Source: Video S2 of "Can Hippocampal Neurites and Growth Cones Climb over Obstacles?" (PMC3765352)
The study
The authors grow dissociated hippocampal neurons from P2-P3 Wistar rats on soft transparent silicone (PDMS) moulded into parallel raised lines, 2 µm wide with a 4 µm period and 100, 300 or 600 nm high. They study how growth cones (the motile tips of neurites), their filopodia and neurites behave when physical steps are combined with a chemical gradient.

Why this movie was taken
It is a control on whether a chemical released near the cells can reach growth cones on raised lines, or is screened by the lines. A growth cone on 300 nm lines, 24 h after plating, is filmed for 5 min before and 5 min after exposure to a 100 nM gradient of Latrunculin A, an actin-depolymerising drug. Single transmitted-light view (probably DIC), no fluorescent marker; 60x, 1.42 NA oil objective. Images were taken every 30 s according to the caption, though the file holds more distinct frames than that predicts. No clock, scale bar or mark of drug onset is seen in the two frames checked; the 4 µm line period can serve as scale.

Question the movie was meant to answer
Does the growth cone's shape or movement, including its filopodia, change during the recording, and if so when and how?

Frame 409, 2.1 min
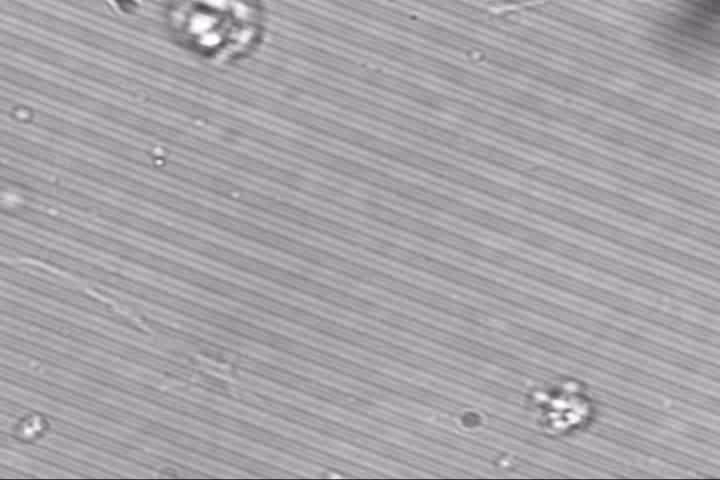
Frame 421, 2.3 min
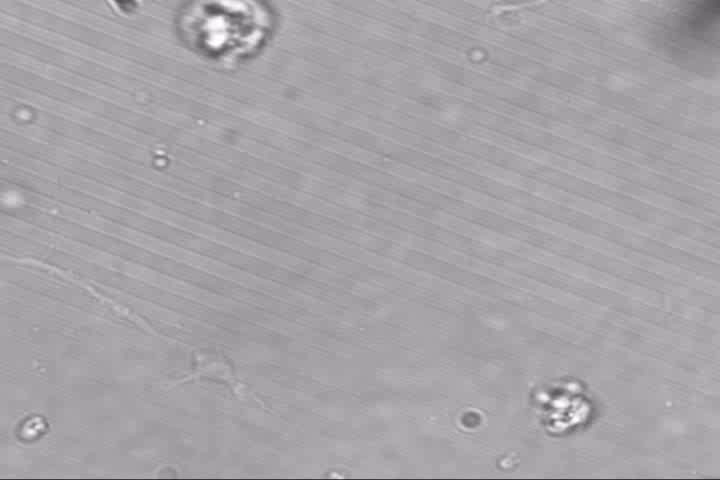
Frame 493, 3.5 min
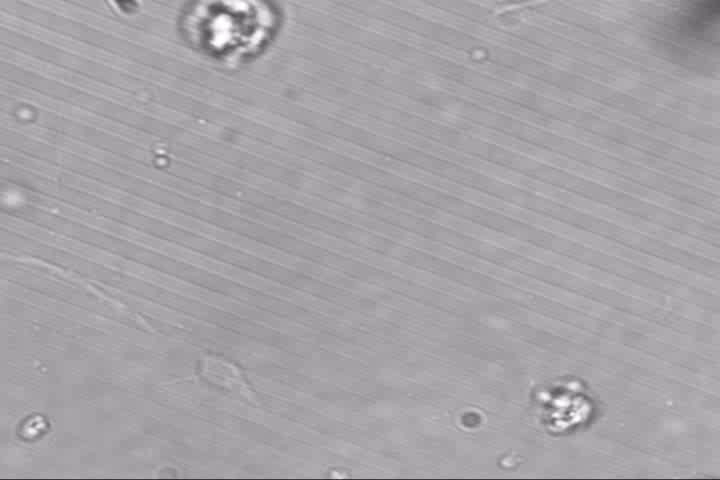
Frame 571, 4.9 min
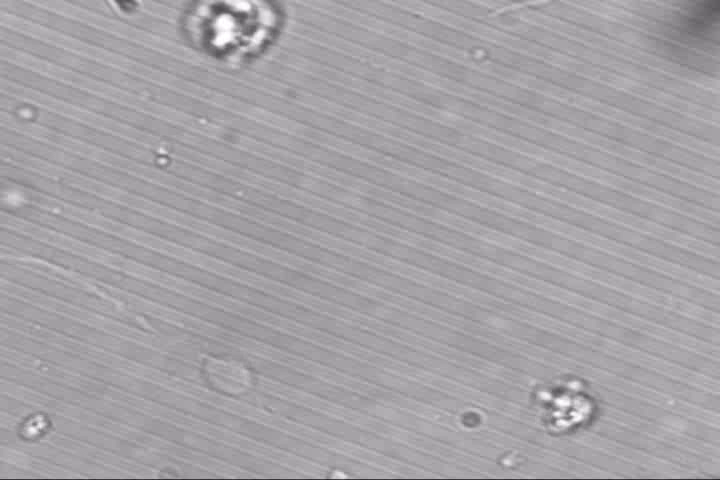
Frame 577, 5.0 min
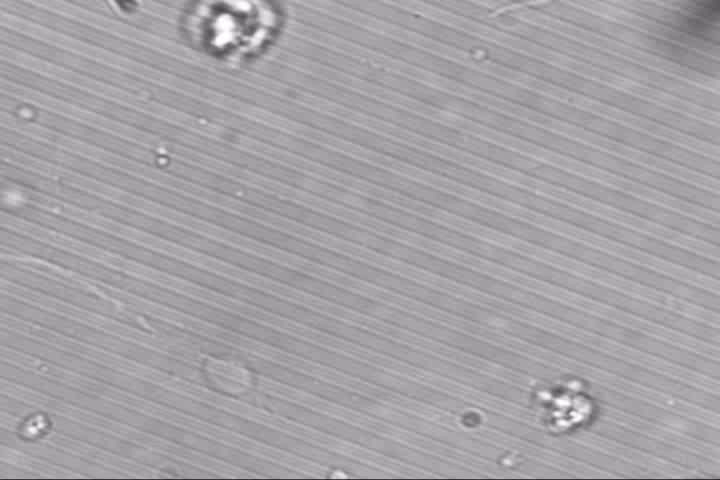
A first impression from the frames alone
The growth cone loses its spikes but becomes a smooth, closed, enlarging lens, which could be flattening or ballooning. Seen: an angular cone with processes at 2.3 min is a rimmed outline by 3.5 min and a smooth lens at 4.4 to 5.0 min. Its enclosed area rises from about 16 to 28 µm² (earlier note, ridge repeat as scale). The rim persists through several focal levels, and no such outline appears in the baseline. Established: Latrunculin A sequesters actin monomer and starves filopodia. Inference: simple collapse would shrink the cone, so enlargement needs another process. Membrane may flatten as inward actin pull fails, or the cone may balloon as its cortex weakens and material enters from the shaft. The notes favour flattening, but projected area alone cannot separate the two. One cone without a vehicle control cannot exclude spontaneous remodelling.

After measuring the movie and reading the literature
Drugged nerve tip rounds up; enlargement unproven
In the one nerve-cell tip filmed, exposure to an actin-blocking drug was followed within five minutes by a change from a spiky shape to a smooth closed oval, and much of its apparent enlargement may be the oval taking in a lobe that was already there.

What is missing comes first. There is one Latrunculin-treated cone, no filmed vehicle, no second cone, no actin label, no height measurement, and a splice of unknown length at frame 300. Cause and mechanism are therefore untested.

A growth cone on 300 nm silicone lines was filmed before and after a Latrunculin A gradient. The first reader saw it lose its spikes and become a smooth lens enlarging from 16 to 28 µm², and asked whether it flattened or ballooned.

The smooth lens is real in this cone. The file holds 20 exposures 30 s apart; extra apparent frames come from 12-frame compression refreshes. A closed dark rim is present in the last 4 of 20 exposures and in 0 of 10 before the splice, although focus covers the same range. A thin distal process survives, so the spikes are not entirely lost.

The enlargement is doubtful. An automatic rim trace gives 16.8, 20.9, 23.2, 24.8 and 27.8 µm², close to the reader's numbers. But the first trace ends at a bright node and omits a distal lobe that the later rim encloses. Body plus lobe, outlined by hand, measures 30.0 and 29.1 µm² in the first two of these exposures, no less than the final lens. Against this, the trace still gains 33% over the last four exposures and 19% between two of similar focus; an earlier hand outline was only 24.2 µm²; the far edge advances more than the rear retreats; and I compared hand with automatic outlines. The final step coincides with a focus change that makes debris look 7% larger. Rounding is clearer: width across the lines rises from 3.5 to 5.0 µm.

The argument that enlargement demands a second process is therefore weakened, not refuted. Loss of filopodia with the body relaxing into a smooth shape would be enough. Weak lens contrast, like the shaft and unlike debris, leans towards a thin structure, but contrast is not height, so flattening and ballooning cannot be separated. Shaft width gives no evidence of inflow.

The paper says growth cones in Latrunculin A stop exploring and their filopodia collapse, citing this video; in the passages read it does not describe the rounded body. A 2007 study reports filopodial collapse at 100 nM in sensory neurons, with no motion after 3.5 min. What is left as new is a smooth oval outline in one hippocampal cone. Video S1, with Netrin-1, shows no lens in 16 sampled frames, but is not a matched control. Interest is low.

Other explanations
Probabilities overlap, since processes can combine. 1. Flattening (area up, height down), about 35% as a contributor. For: traced area rise in exposures 16-19; rim 8-13 grey levels below surroundings, interior 2-7 above; lens contrast about -18 to +18, like the thin shaft and far below rounded debris (-57 to +74). Against: contrast depends on focus and is not height; growth is doubtful once the lobe is counted. 2. Ballooning with inflow, about 15%. For: smooth convex rim, traced area rise, matched-ridge shaft amplitude 19.8 to 17.0. Against: shaft width 5.0 to 4.5 px is within resolution; weak lens contrast. Neither can be tested without z data. 3. Bare silicone inside a ring, about 5%, not excluded: the line pattern crosses the interior at control-like amplitude (0.91 against 1.00 +-0.15), which a thin transparent cone also allows. 4. Focus artefact alone, under 5% for the shape (rim persists through several focal levels; 0 of 10 baseline exposures show it over the same range), but it adds to the last area step. 5. Spontaneous remodelling, flow or pipette disturbance, about 15%: one cone, splice at frame 300, no filmed vehicle. The paper says vehicle pipettes did not affect navigation (Figure S2 caption), not that cone shape was unchanged.

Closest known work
Nearest: PMC2034605 (opened). DRG growth cones; at 100 nM Latrunculin A moving filopodia collapsed, with no detectable motion or force, and no motion after 3.5 min in its Figure 6 example. Same: drug, concentration, time scale, filopodial collapse. Different: cell type, flat coverslip, drug added rather than released as a gradient from a pipette. The text describes no lens or area; its figure was not seen and may show a rounded cone. What is left as new: a smooth closed oval outline in one hippocampal cone on ridges. PMC3749134 (opened by keyword, no Latrunculin match): abstract gives hippocampal growth-cone area 8-10 µm²; definitions may differ. PMC3705140 (opened by keyword): 'fold collapse' without retraction in NG108-15 cells; no Latrunculin match; cites Marsh and Letourneau 1984 on neurites growing without filopodia or lamellipodia in cytochalasin B (title only, not opened). PMC4493769 (opened by keyword): cites cytochalasin work on growth cones (titles only); says the relation of membrane tension and trafficking in cones is poorly understood. PMC12457675 and PMC9016625 (opened, no match). The search covers open papers only.

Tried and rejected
Energy-based segmentation of body area: fragmented after the splice, discarded. Ridge visibility through the lens as a test of what is inside: uninformative. Shaft thinning as evidence for inflow: below resolution. 10.4 px as the 4 µm repeat: rejected, the true repeat is 31 px and 10.4 px its third harmonic. 'More distinct frames than the caption predicts': codec refreshes. Height from contrast: not usable. Display of the PBS control picture: refused.

